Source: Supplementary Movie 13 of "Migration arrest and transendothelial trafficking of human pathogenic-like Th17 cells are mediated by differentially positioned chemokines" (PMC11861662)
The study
The authors sort subgroups of CD4+ T cells from the blood of healthy donors by their surface chemokine receptors CCR6 and CCR2, perfuse them over cultured human endothelial cells in flow chambers, and block individual receptors or ligands to test what each does.

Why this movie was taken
It is the drug-treated example of a pair, with an untreated control filmed separately. The T cells are CCR6+(high)CCR2+ and were pre-incubated for 30 min with maraviroc (10 µM), a CCR5 antagonist, which stays in the medium. The layer below is human umbilical vein endothelial cells (HUVECs) on fibronectin, activated with TNF-α for 18–20 h. Single panel, grey transmitted-light DIC, 20x objective, no fluorescent marker. Shear stress is 0.75 dyne/cm2 for 4 min, then 3 dyne/cm2 for 16 min. Acquisition was at four frames per second; this file has 99 frames, on average about 12 s apart by the printed clock (0:00 to about 20:05). Scale bar 50 µm.

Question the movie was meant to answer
How do these T cells behave on the activated endothelial layer under flow when CCR5 is blocked?

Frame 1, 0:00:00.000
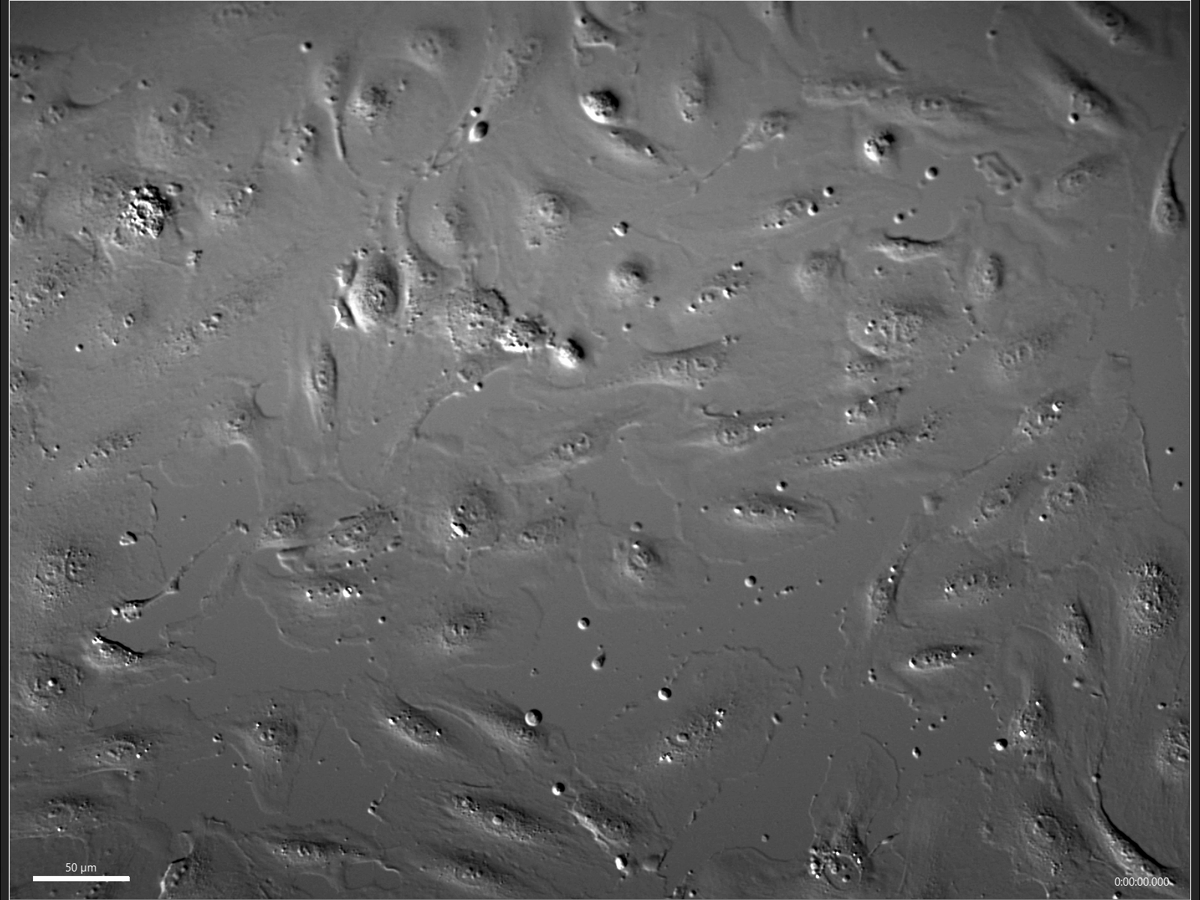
The endothelial layer here is a model of an inflamed vessel wall, and the T cells perfused over it must leave the stream against shear. In such models, TNF-α makes HUVECs display E-selectin, VCAM-1 and ICAM-1 and produce chemokines. T cells tether and roll, then chemokine signals through their G-protein-coupled receptors switch integrins such as LFA-1 and VLA-4 to high affinity. The T cells arrest, flatten, crawl and may squeeze beneath the endothelium. CCR6, CCR2 and CCR5 could each serve different steps; maraviroc holds CCR5 inactive, so whichever step fails should reveal its share, judged against the untreated control.

At time zero the HUVECs are spread thin and adherent, with oval nuclei, prominent nucleoli and granular perinuclear cytoplasm. Their ruffled margins leave smooth areas that are probably exposed fibronectin, so a T cell there would not be crossing endothelium. A few rounded, heavily granular cells are probably stressed or dying. Scattered compact round bodies, the larger about 6–9 µm across, could be T cells already settled or debris; one frame cannot separate them. None is clearly flattened and polarized like a crawling T cell, so the layer appears ready but recruitment has barely begun, if at all.

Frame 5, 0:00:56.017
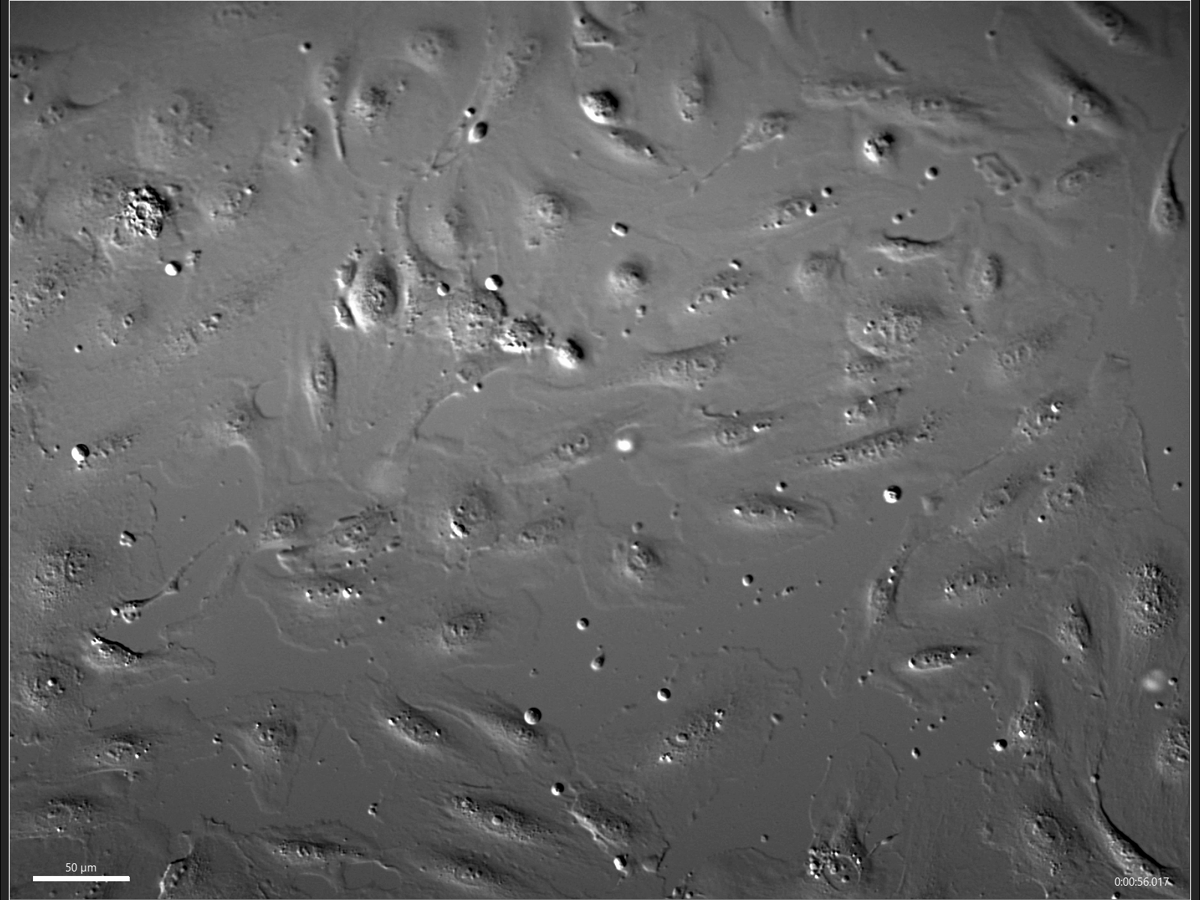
The perfused T cells have now reached the inflamed endothelium and are making their first contacts under the low 0.75 dyne/cm² shear. None were evident for roughly the first half minute. Then compact round cells, about 8 µm across, appeared in focus against the HUVECs, while brighter or blurred ones were probably still travelling above the layer. The earliest in-focus arrivals are no longer where they were first seen, and by 56 s other cells occupy new sites, including beside the granular endothelial cluster. This turnover fits brief tethering or rolling, probably on E-selectin and VCAM-1, rather than stable arrest, though the sampling is too sparse to trace individual cells or exclude near-wall drift.

The new cells remain round, with no clear spreading or polarization, so maraviroc's effect on arrest cannot yet be judged. Most round bodies present at time zero have stayed put, making them more likely pre-existing debris or detached-cell remnants than newly recruited T cells.

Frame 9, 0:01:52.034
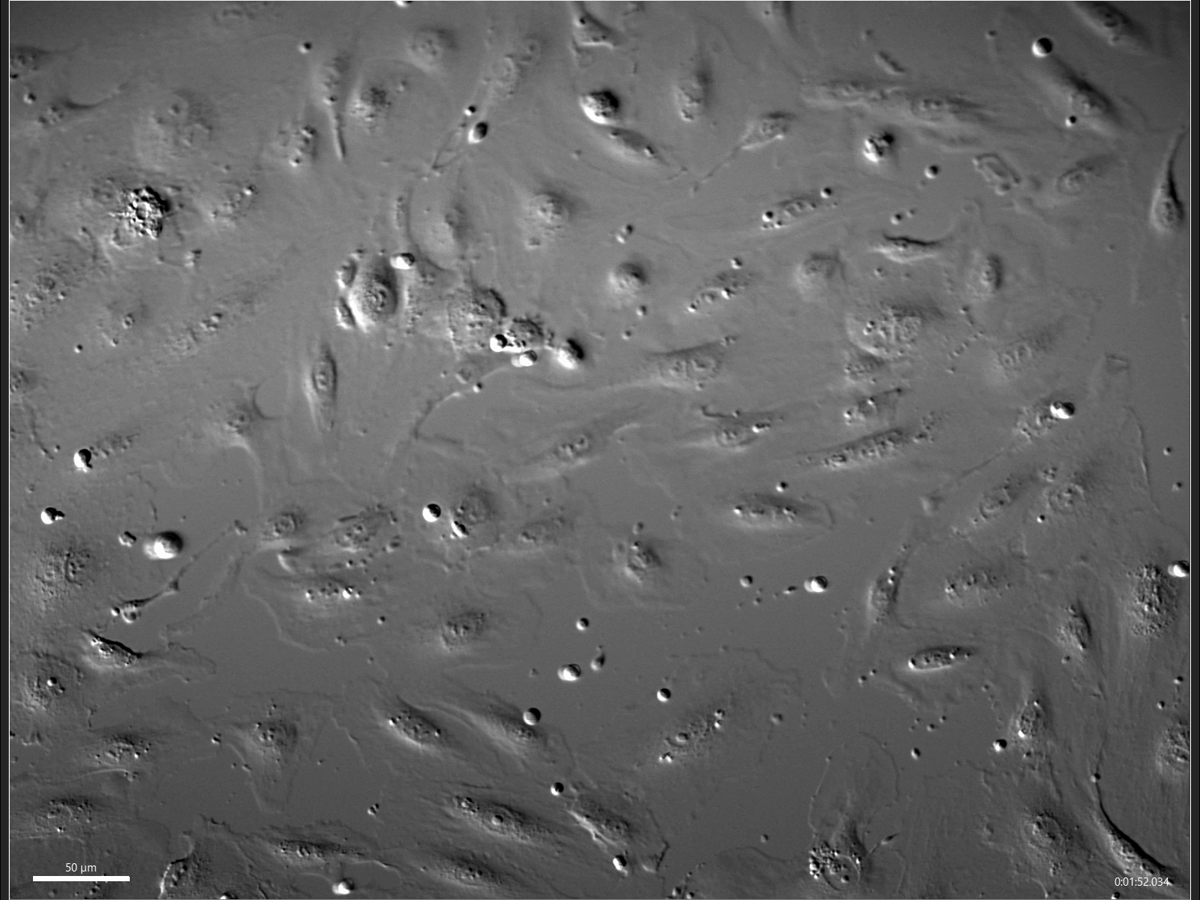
More T cells are now engaging the inflamed endothelium, and with CCR5 blocked at least some can be held in place under low shear. About a dozen bright round cells lie near the surface, up from a handful at 56 s. Capture is still selective: fast cells streak past, and several earlier contacts, including the one beside the granular cluster, were lost within about 14 s.

One T cell landed beside a HUVEC nucleus early in the interval and stayed for over 40 s, creeping only about 10 µm along the flow axis. Such slow, continuous drift in a round cell suggests very slow rolling or early integrin-supported deceleration. Another has held its site throughout with a slight change in outline. That modifies my earlier reading of brief contacts only: retention is beginning, perhaps through VLA-4–VCAM-1 bonds, with activation by other chemokine receptors possible. Neither has flattened or clearly polarized, so firm arrest is unproven. Some newcomers sit over smooth gaps, where they may contact fibronectin rather than endothelium.

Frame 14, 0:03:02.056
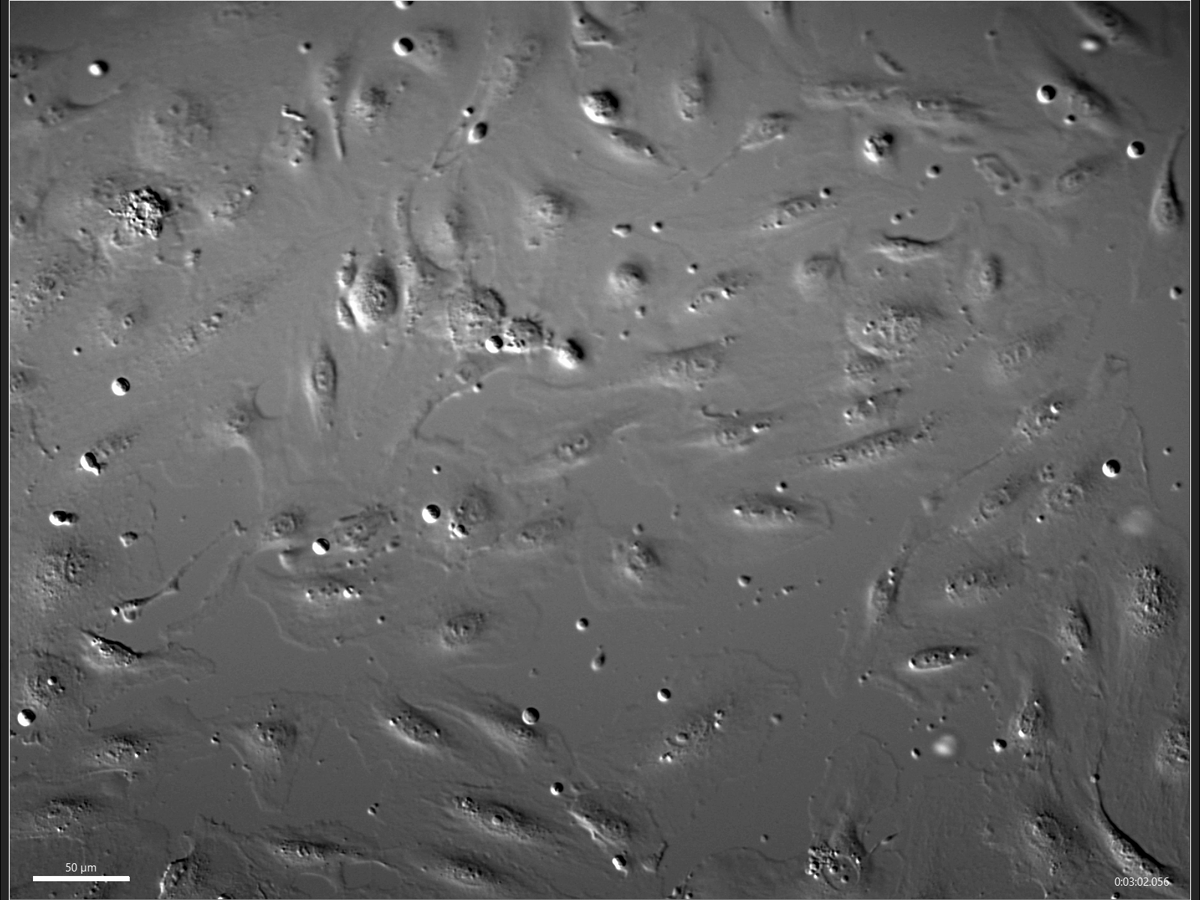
Low-shear recruitment is now mostly turnover, with a few T cells retained despite CCR5 blockade. About a dozen compact cells are still near the surface, but many of those present at 1:52 have gone and others have replaced them, so capture roughly balances loss. One round newcomer left of the large granular HUVEC cluster has held for nearly a minute, creeping about 14 µm and slowing. This fits selectin or VLA-4 bonds braking a rolling cell before arrest; the cell that has held its site near a HUVEC nucleus still does.

The creep of such round cells gives the flow direction. Two retained cells near the downstream margin have lost their round outline and shifted about 5–6 µm against it. Passive drag does not easily explain upstream movement, so these are probably beginning to spread and crawl on integrins. That would suggest some activation persists without CCR5, perhaps through CCR6, which supports arrest of related CCR6+ CD8 T cells on TNF-activated HUVECs (PMC5869018). None shows passage beneath the endothelium, and these bonds have yet to face 3 dyne/cm².

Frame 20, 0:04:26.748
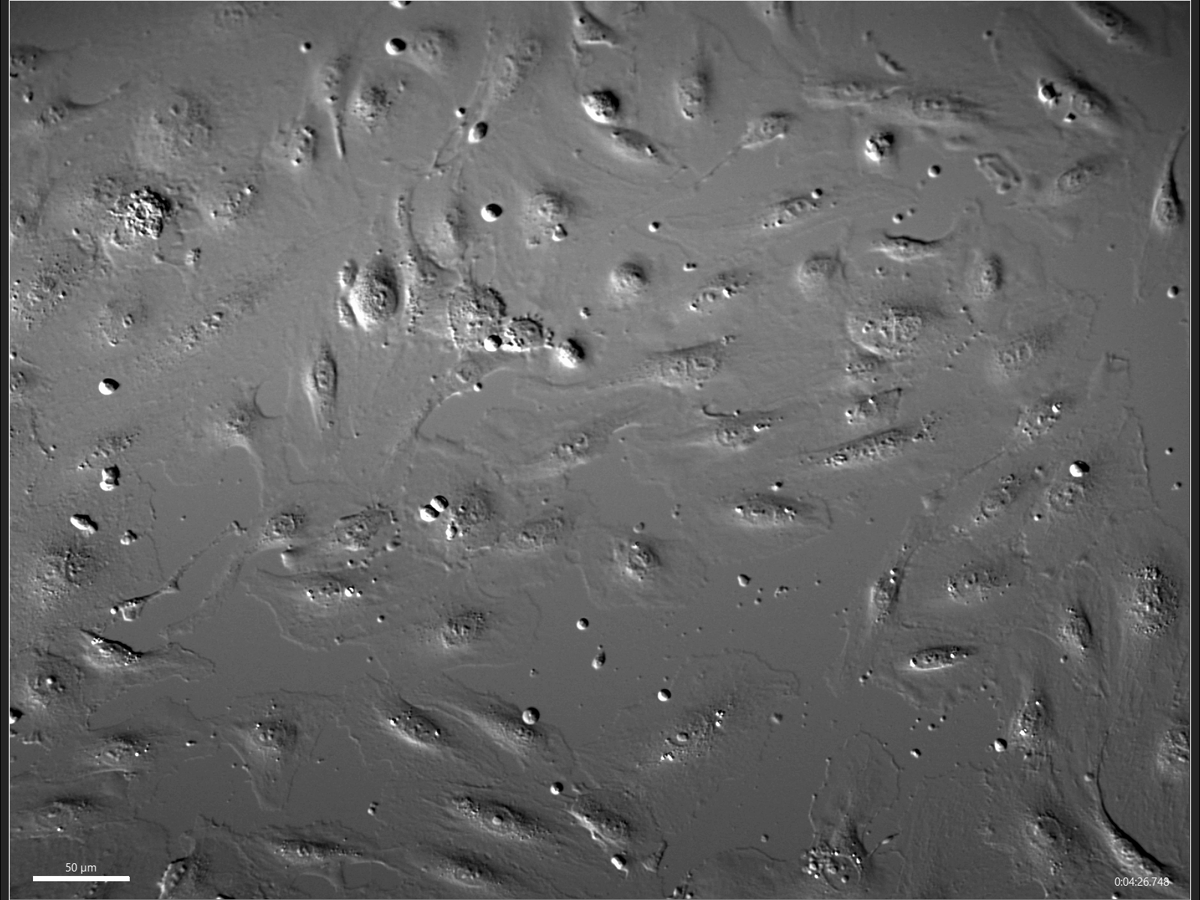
The shear step has now sorted the T cells: those with strong enough adhesions remain, while weakly held ones are gone. Brief contacts continued up to the scheduled rise to 3 dyne/cm² at 4 min. Passing cells then appear as streaks, and by 4:26 about ten T cells remain, several of which had already settled under low shear.

Some T cells are clearly activating despite CCR5 blockade. The two suspected crawlers have become elongated and moved another 11–13 µm, opposite to the drift of round cells and loose bodies, so probably upstream. That 8–9 µm/min fits active crawling; in other work, upstream crawling relies on LFA-1–ICAM-1. The newcomer left of the granular cluster has become oval, and a cell beside a HUVEC nucleus has lost its round profile after the step, probably by spreading. Others stay round and creep downstream, suggesting rolling or incomplete arrest. One T cell has settled against the long-held cell, possibly captured by it.

CCR5 therefore seems dispensable for arrest in at least some cells, if maraviroc blocks it fully. None has visibly passed beneath the endothelium.

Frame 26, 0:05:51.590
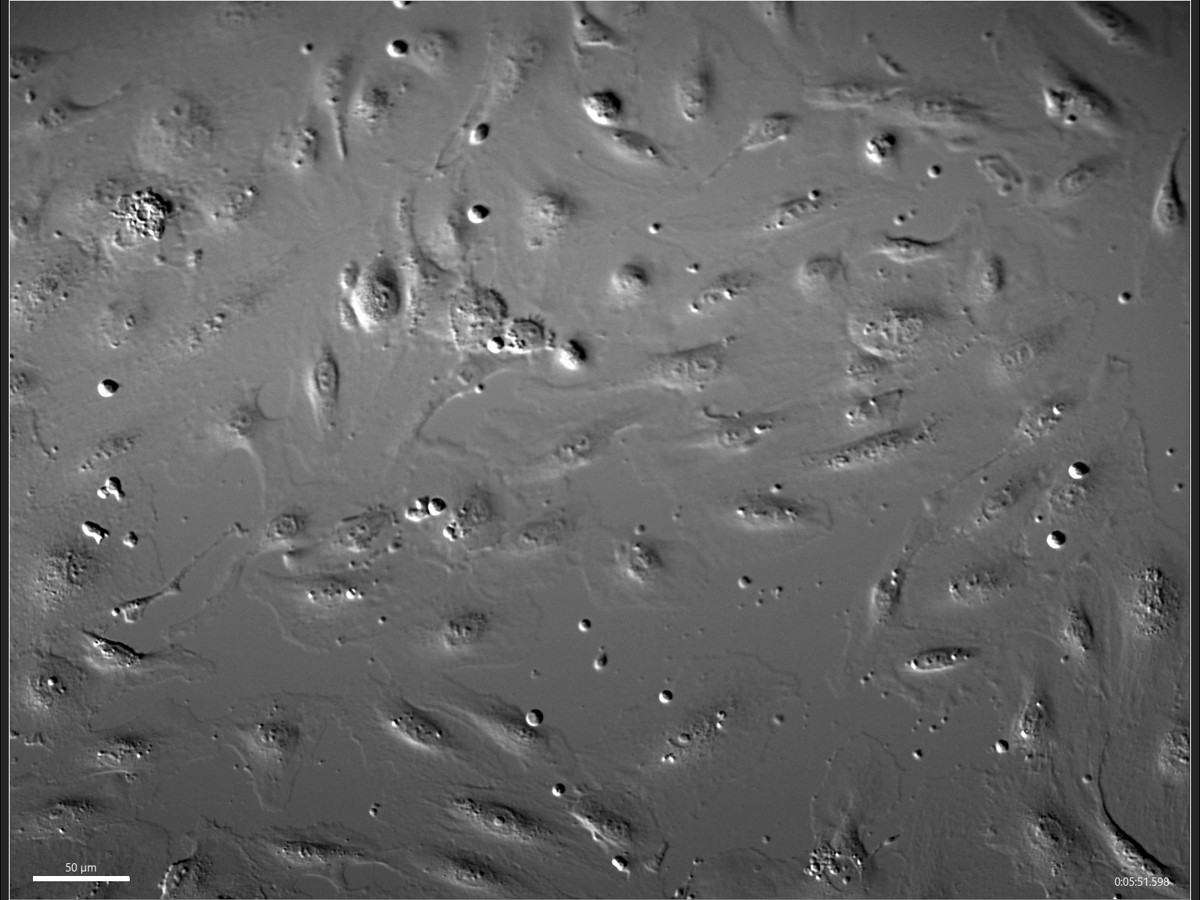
Most retained T cells now hold against 3 dyne/cm², and a few are remodelling, so firm adhesion and shape change proceed in some cells despite CCR5 blockade. The two suspected crawlers turn lobed and irregular, but each moves only about 5–6 µm in 85 s, roughly half the earlier pace, and one moves mostly across the flow. This looks like exploratory protrusion and turning, probably actin-driven on LFA-1 and VLA-4. In the touching pair, the downstream cell sends out thin, flat protrusions within about 15 s and has flattened completely by about 5:23, while its partner stays round; the two are still in contact.

The cell left of the granular cluster has stopped creeping: it moves only about 1 µm and keeps a small point on its upstream side. Its arrest has firmed under the higher shear, with perhaps the start of polarity. Capture has not stopped either. What is probably one cell rolls downstream at about 1–2 µm/s and then disappears, while another appears only at the end. A T cell against an upstream HUVEC has blended into its relief, but flattening on top explains this as well as passage underneath.

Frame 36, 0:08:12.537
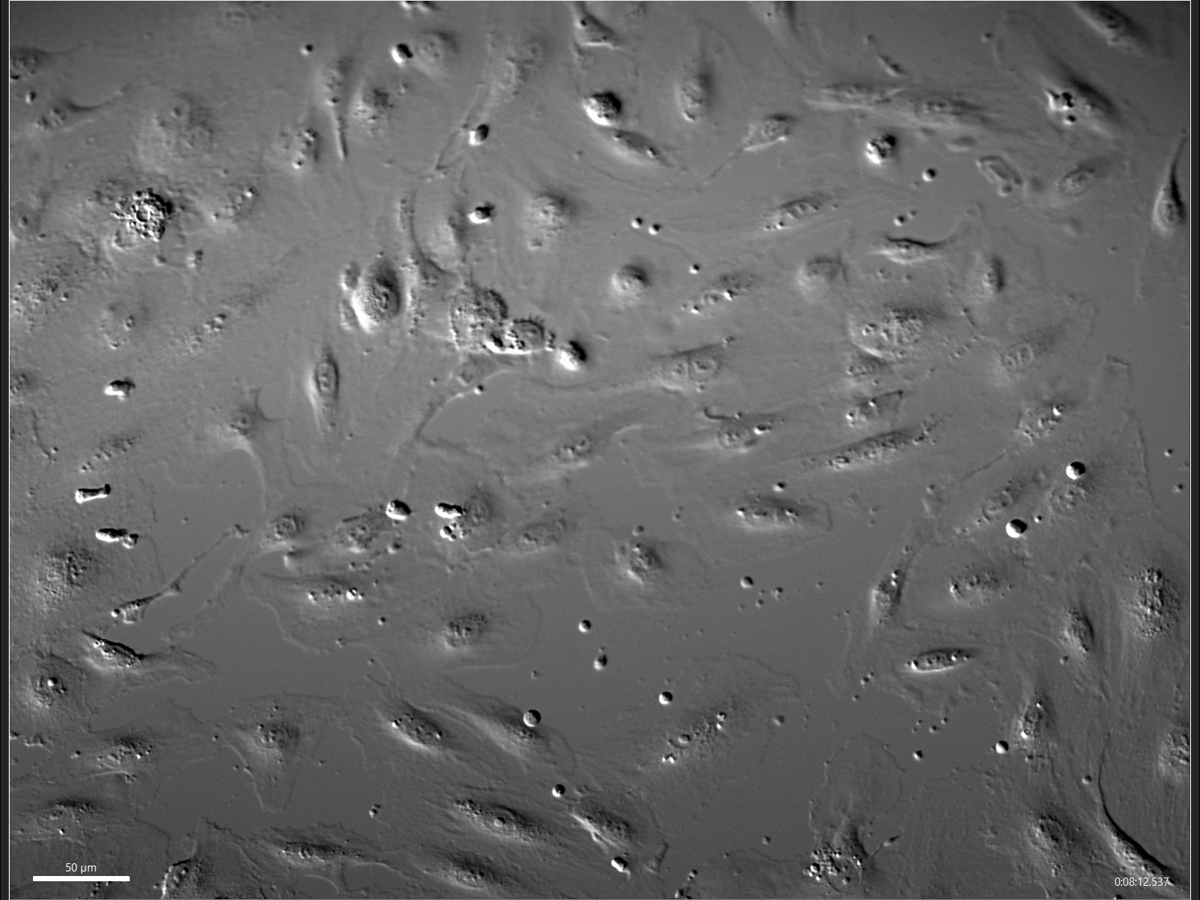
Late activation is spreading to more of the retained T cells, so CCR5 blockade leaves polarization and crawling possible at 3 dyne/cm². The two suspected crawlers stretch from lobed shapes into elongated cells about 15–17 µm long. One shifts roughly 8 µm downstream and the other as far upstream, about 4 µm/min each. Opposite directions argue for self-driven movement, probably actomyosin working through integrins.

The T cell left of the granular cluster, arrested until now, becomes irregular and advances about 6 µm upstream, so its arrest was slow to convert rather than failed. The touching pair separates to about 27 µm, one partner moving downstream as the other elongates and moves upstream.

A third kind of change begins in a round T cell half outside the filmed area, beside the nucleus near the top of the layer, where it has sat since before 2 min. From about 7:02 it pushes out a broad, soft, low-relief front while its rear stays round and in high relief. This could be a surface lamella or the first part of the cell slipping beneath the HUVEC.

Rolling continues: one round cell creeps at 0.3–0.7 µm/s and then lets go, probably travelling another 60–70 µm in 14 s before disappearing. Another follows at about 1 µm/s.

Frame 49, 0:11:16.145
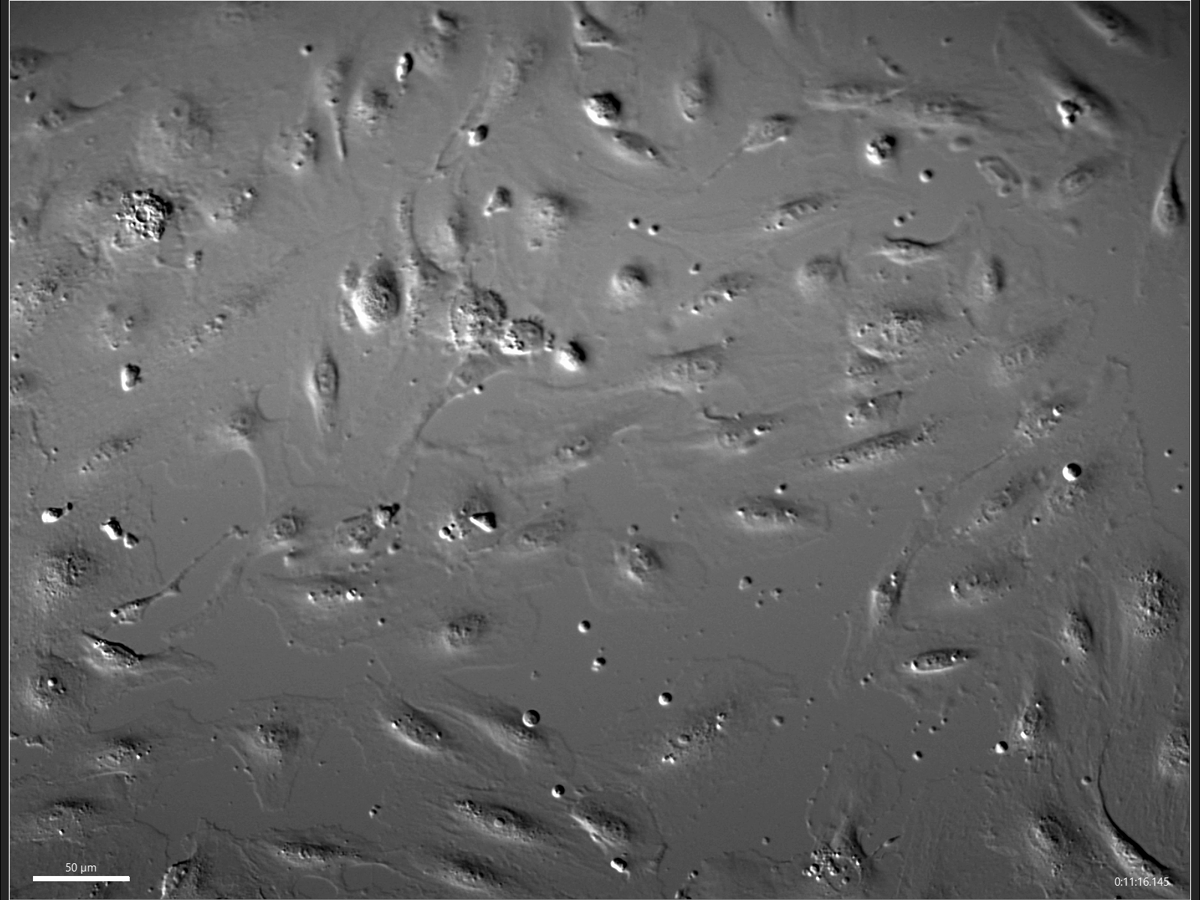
One T cell now probably transmigrates despite CCR5 blockade. The round cell by the HUVEC nucleus near the top of the layer empties its raised rear into its low-relief front. By about 9:51 the whole body is soft and flat, its contrast well below that of the surface crawlers. It keeps moving upstream over the next minute, so it is alive and motile rather than collapsed. A raised rear feeding a flattened front fits a cell slipping under the endothelium; without a junction marker I call it probable.

The others crawl on the surface. One early crawler migrates about 24 µm (7–8 µm/min) downstream, while its neighbour barely advances and repeatedly changes shape. In the former touching pair, one partner travels about 16 µm upstream and ends broad and angular; the other goes downstream, elongating and then contracting. These cycles suggest actin-driven protrusion and myosin-driven retraction.

A T cell upstream of the large endothelial nucleus flattens too, but keeps a sharp edge, so it is probably only spread on top. The cell against the upstream HUVEC regains strong relief, showing that flattening alone can reverse. One round cell leaves early, and another holds still for three minutes without spreading.

The contracted partner looks lobed and lower against a HUVEC, which could be early transmigration or just flattening.

